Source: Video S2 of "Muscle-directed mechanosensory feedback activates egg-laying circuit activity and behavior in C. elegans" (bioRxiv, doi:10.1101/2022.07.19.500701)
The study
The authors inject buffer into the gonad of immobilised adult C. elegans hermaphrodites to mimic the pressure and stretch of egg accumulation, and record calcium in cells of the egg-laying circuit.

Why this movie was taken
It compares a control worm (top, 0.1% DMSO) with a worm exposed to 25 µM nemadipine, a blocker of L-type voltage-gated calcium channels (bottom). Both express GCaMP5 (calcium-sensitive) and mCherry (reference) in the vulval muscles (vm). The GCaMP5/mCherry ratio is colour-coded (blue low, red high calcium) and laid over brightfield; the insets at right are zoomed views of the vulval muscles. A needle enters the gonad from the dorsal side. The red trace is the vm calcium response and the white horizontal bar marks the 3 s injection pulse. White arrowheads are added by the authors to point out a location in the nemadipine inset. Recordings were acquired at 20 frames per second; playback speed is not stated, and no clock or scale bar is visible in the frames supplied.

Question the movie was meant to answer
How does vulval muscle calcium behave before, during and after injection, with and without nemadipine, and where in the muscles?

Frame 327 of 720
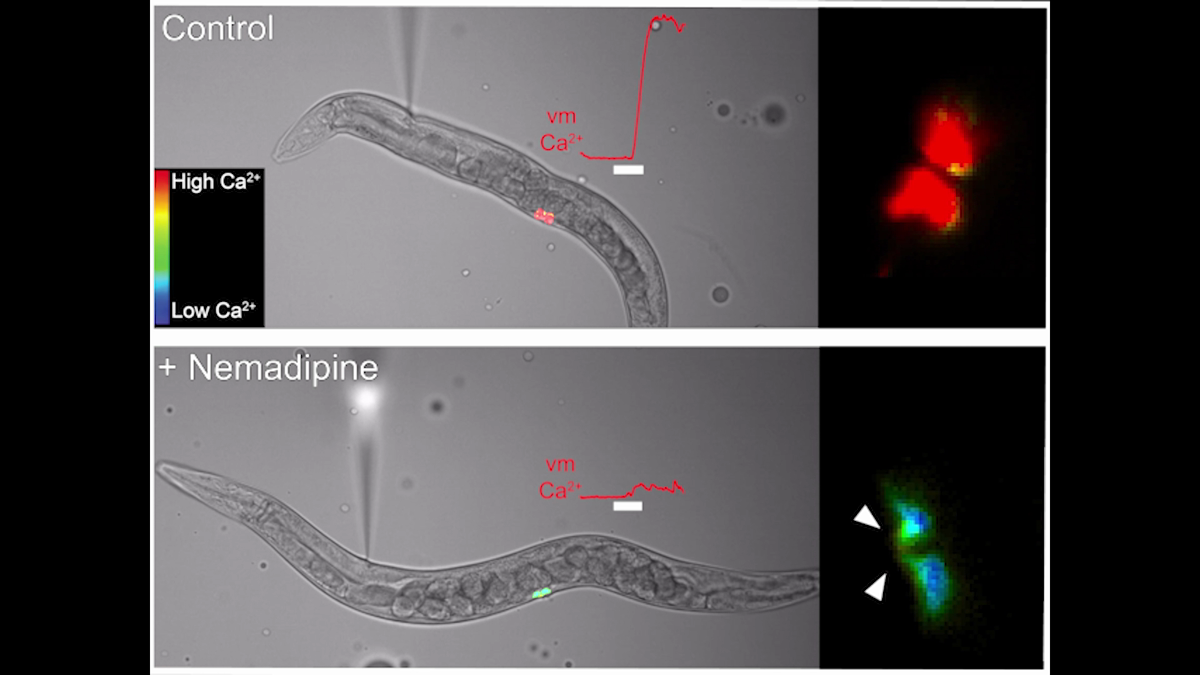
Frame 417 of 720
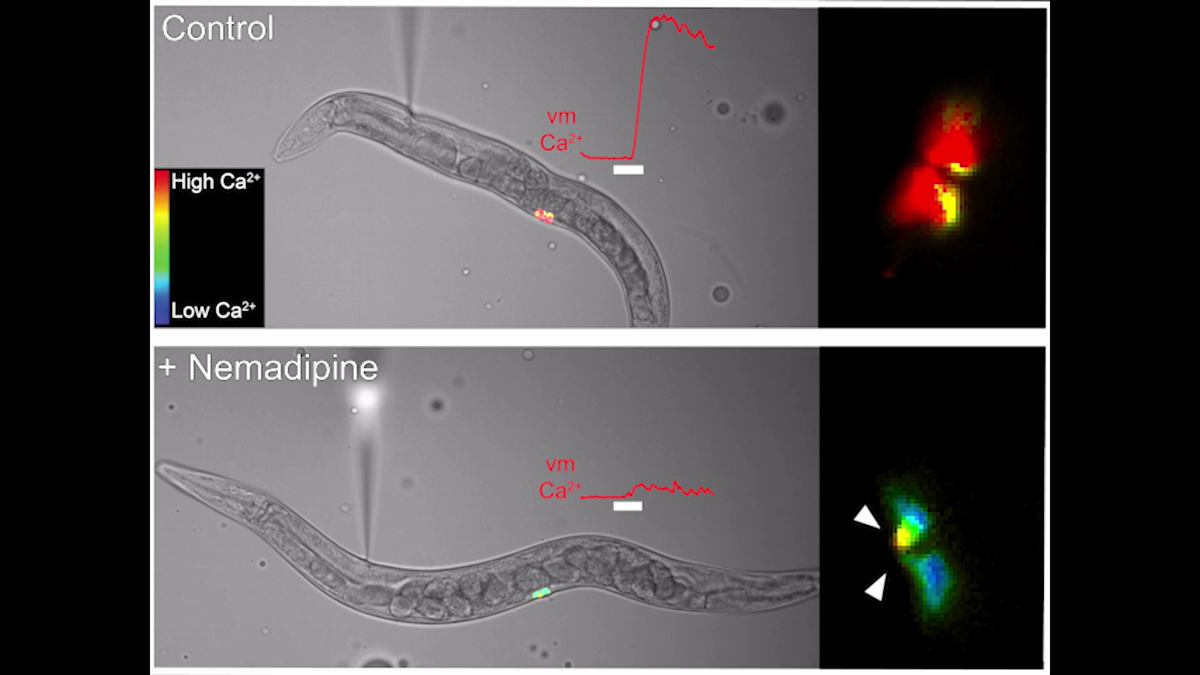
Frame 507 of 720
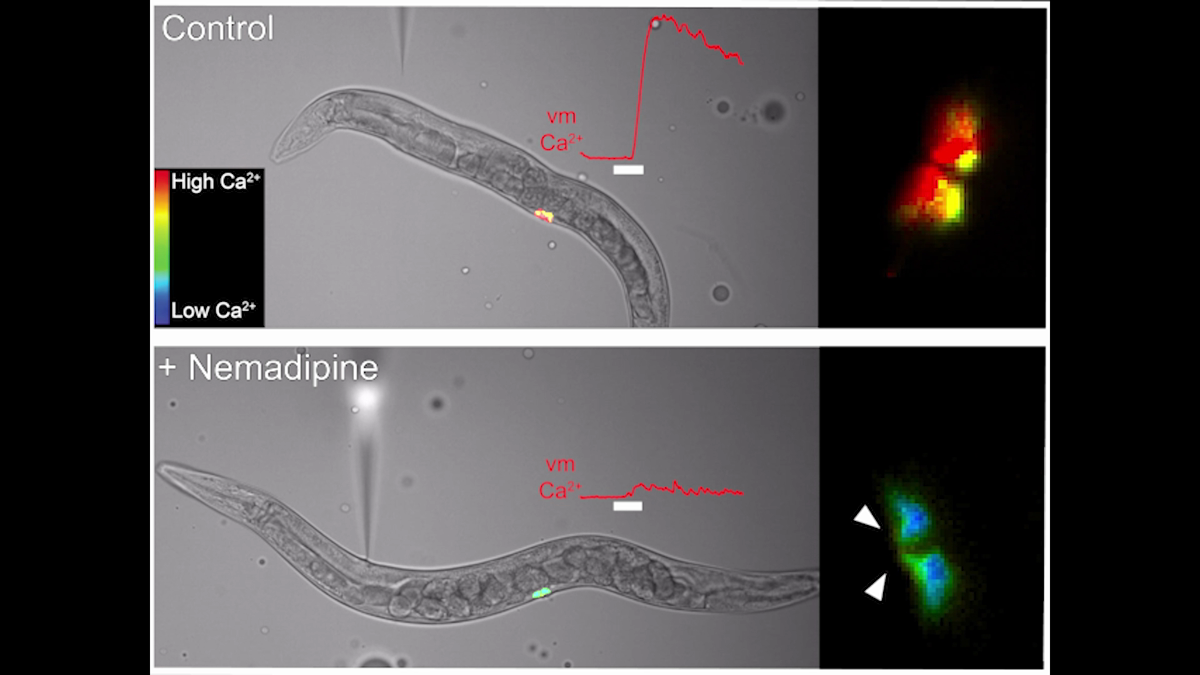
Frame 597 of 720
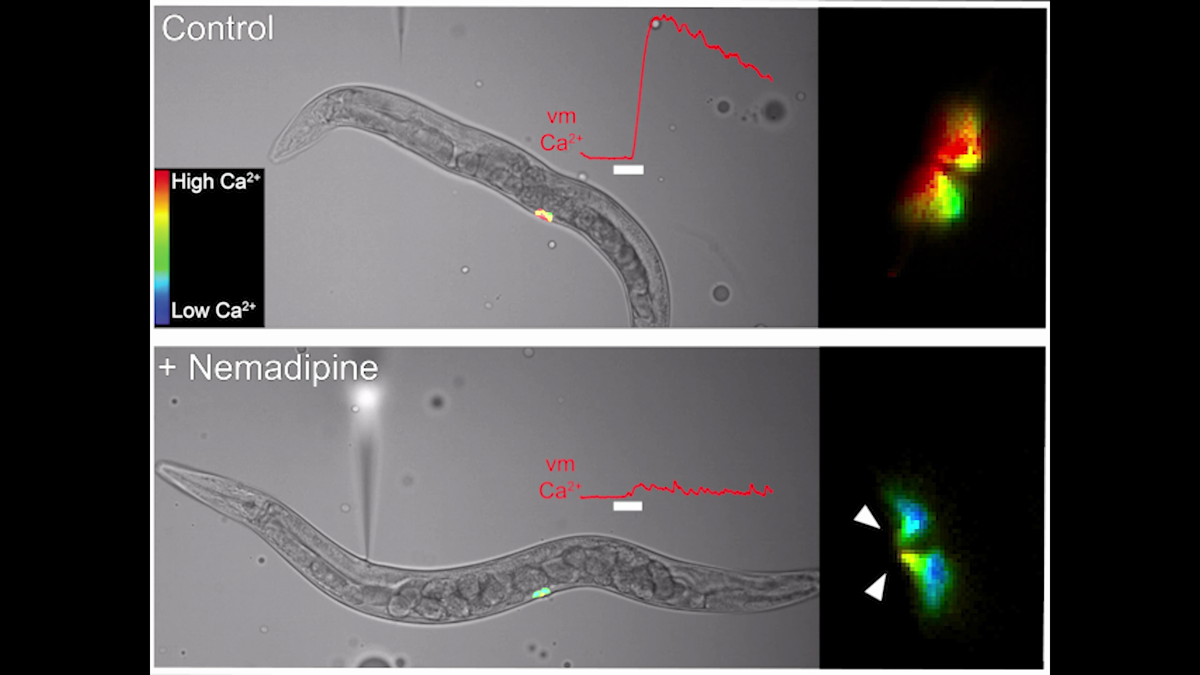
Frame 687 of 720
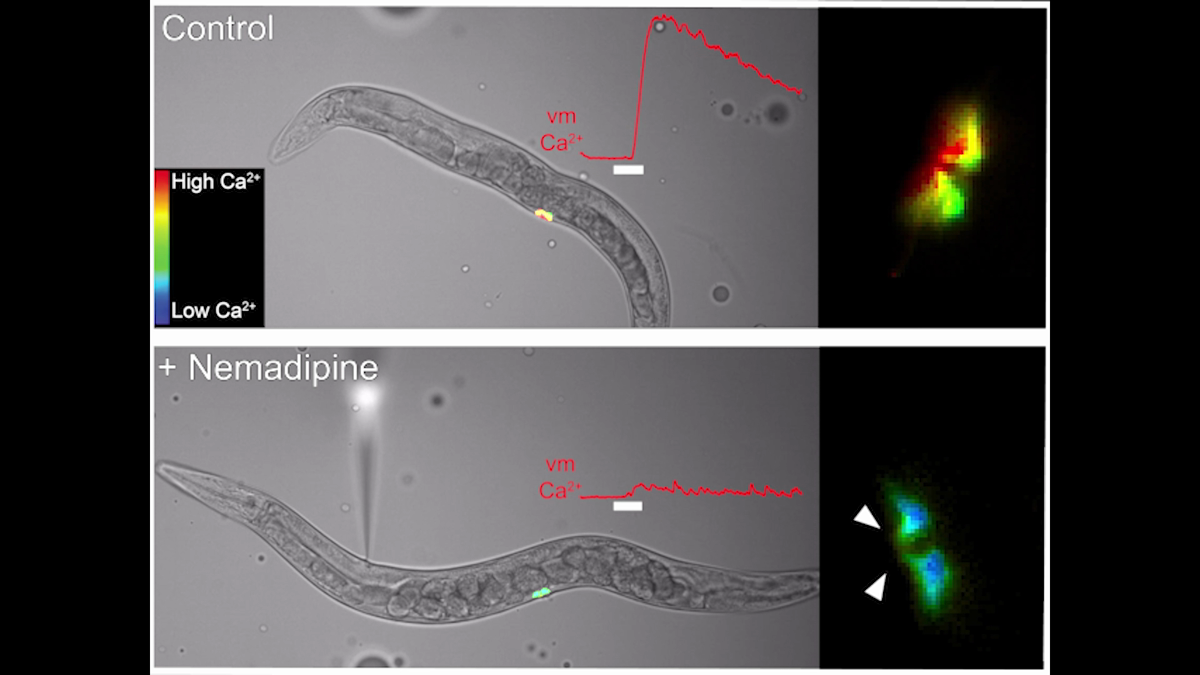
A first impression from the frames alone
Local calcium transients at the vulval tips survive L-type block and rarely spread. Seen: after injection the facing tips repeatedly rise to the upper part of the ratio scale and fall halfway in about 0.5 s, roughly once a second, while muscle bodies and far ends stay low and the averaged trace barely ripples. Known: weak egg-laying twitches show calcium mostly at vm1 ventral tips. Inference: a trigger compartment at the vulval ends may not depend fully on L-type channels, with L-type current normally carrying the signal through the rest of the cell. Averaging over the whole muscle would nearly hide this. Residual L-type current, T-type or other channels, or store release could supply the calcium. The authors mark the location, so the presence of the signal is not new; its source and confinement are the open part.

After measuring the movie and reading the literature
Vulval muscle tips still flicker under channel blocker
In one worm treated with a calcium-channel blocker, the ends of the egg-laying muscles nearest the vulva kept flashing with brief calcium pulses after injection (10 at the front tip, 10 at the back tip) while most of each muscle stayed quiet; the authors already mark this as leftover activity of the vm1 muscle cells, and the movie cannot tell a separate calcium source from an incomplete block.

What is missing comes first. The claim that tip calcium is independent of L-type channels needs a dose series, strong egl-19 reduction and T-type or store-release mutants scored at the tips. None can be run here and I found none in the paper. There is one drugged worm, and no other movie opened contains nemadipine.

The flicker itself is real. After injection, the two facing ends of the vulval muscles repeatedly redden: ten events at the anterior tip and ten at the posterior tip in frames 285-719. With the 3 s bar as clock (about 24 file frames per second), that is one per tip about every 2 s, or about one per second pooled. Events rise in a few frames and half-decay in about 0.4-0.5 s. None appears before injection.

They look like calcium. Brightness rises with the ratio at 13 of 13 isolated events, opposite to an mCherry dip. Against this, muscle position shifts with the events (r=-0.88 and 0.82). The shift is small, its measure depends on colour, and calcium-driven contraction would cause it too, so motion is unlikely but not excluded.

Front and back show no detectable coupling: 3 coincidences seen, 3 expected. Confinement is graded. In eight isolated anterior events the anterior body rises by about a quarter of the tip change, with no detectable change at the far end or in the other set; over the whole record anterior tip and body correlate at 0.85. In five posterior events the body change is not significant. The drawn average carries the events (r=0.79, roughly frames 285-430) at 3-12 pixels against a control peak of 141. During injection the drugged bodies also rise.

The authors already name this signal: the Video S2 legend marks 'residual Ca2+ activity from vm1 muscles in nemadipine-treated animals'. Fig 1E-F plots whole-muscle averages, with a small non-zero response under drug. Drug-free twitches are strongest at ventral vm1 tips (PMC5142809), and anterior-only or posterior-only twitches are known (PMC3601818). Ordinary vm1 twitching under incomplete block is therefore the simplest reading, about 65%.

A non-L-type tip source stays open, about 20%. Strong tips beside quiet bodies and a control response that begins at the facing edge suit it, but residual channels concentrated or more effective at the tips would look the same.

Verdict: observation confirmed in one worm, core point already in the source legend, mechanism untested. Timing, independence and graded spread are the small additions.

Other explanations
1. Non-L-type tip source (receptor or stretch channel, T-type, store release), L-type only amplifying. FOR: tip peaks of 0.75-0.88 beside bodies at or below 0.27; control response starts at the facing edge. AGAINST: every needed test (dose series, strong egl-19, cca-1, unc-68, itr-1) is missing. About 20%.
2. Motion, focus or mCherry-dip artefact. FOR: centroid shift tracks tip level (r=-0.88, 0.82); fixed regions; dim-edge hue is noisy; raw mCherry not available. AGAINST: brightness rises at 13 of 13 events; the hottest pixels anywhere in a wider window vary from 0.59 to 1.00, so it is not only a shift into a region; fast-up, slow-down waveform. Contraction driven by calcium would give the same shift. About 5%.
3. Synaptic drive onto the tips. FOR: VB6/VA7 innervate vm1. AGAINST: the whole-muscle injection response survives unc-13, though tips were not scored. It concerns the trigger and can coexist with the first two; as sole account about 5%.
Remaining 5%: other.

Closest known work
Nearest: the source preprint (opened): same movie, same location, same statement of residual vm1 activity. Left as new: only timing, front/back independence and graded spread, in one worm.
PMC5142809 (passages read): twitch calcium strongest at ventral vm1 tips in drug-free moving worms, phased with body bends; no L-type block.
PMC3601818 (passages read): single anterior-only or posterior-only transients in wild-type twitches, asynchronous in lin-12 mutants; no L-type block.
PMC10514701 (passages read): EGL-19 isoform tagging; passages found do not settle tip against body.
Searches for store or T-type calcium in vulval muscle gave no match among titles and openings returned. The journal version was not found.

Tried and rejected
MCherry dip: judged unlikely because brightness rises with the ratio at 13 of 13 isolated events, whichever channel or sum sets brightness; the other 7 events were not checked this way and the raw mCherry channel is not available.
Repeated frames: inset differences never reach zero (minimum 0.78).
Front/back synchrony: coincidence at chance over 10+10 events, a small sample.
Contraction lag: centroid correlates at r=-0.88 and 0.82 near zero lag, but the mask depends on colour, so it neither proves nor excludes motion.
Control tip events: uninformative through saturation.
Prodding movie as repeat: trace ripples, tips not resolvable.
One script failed part-way and was rerun.

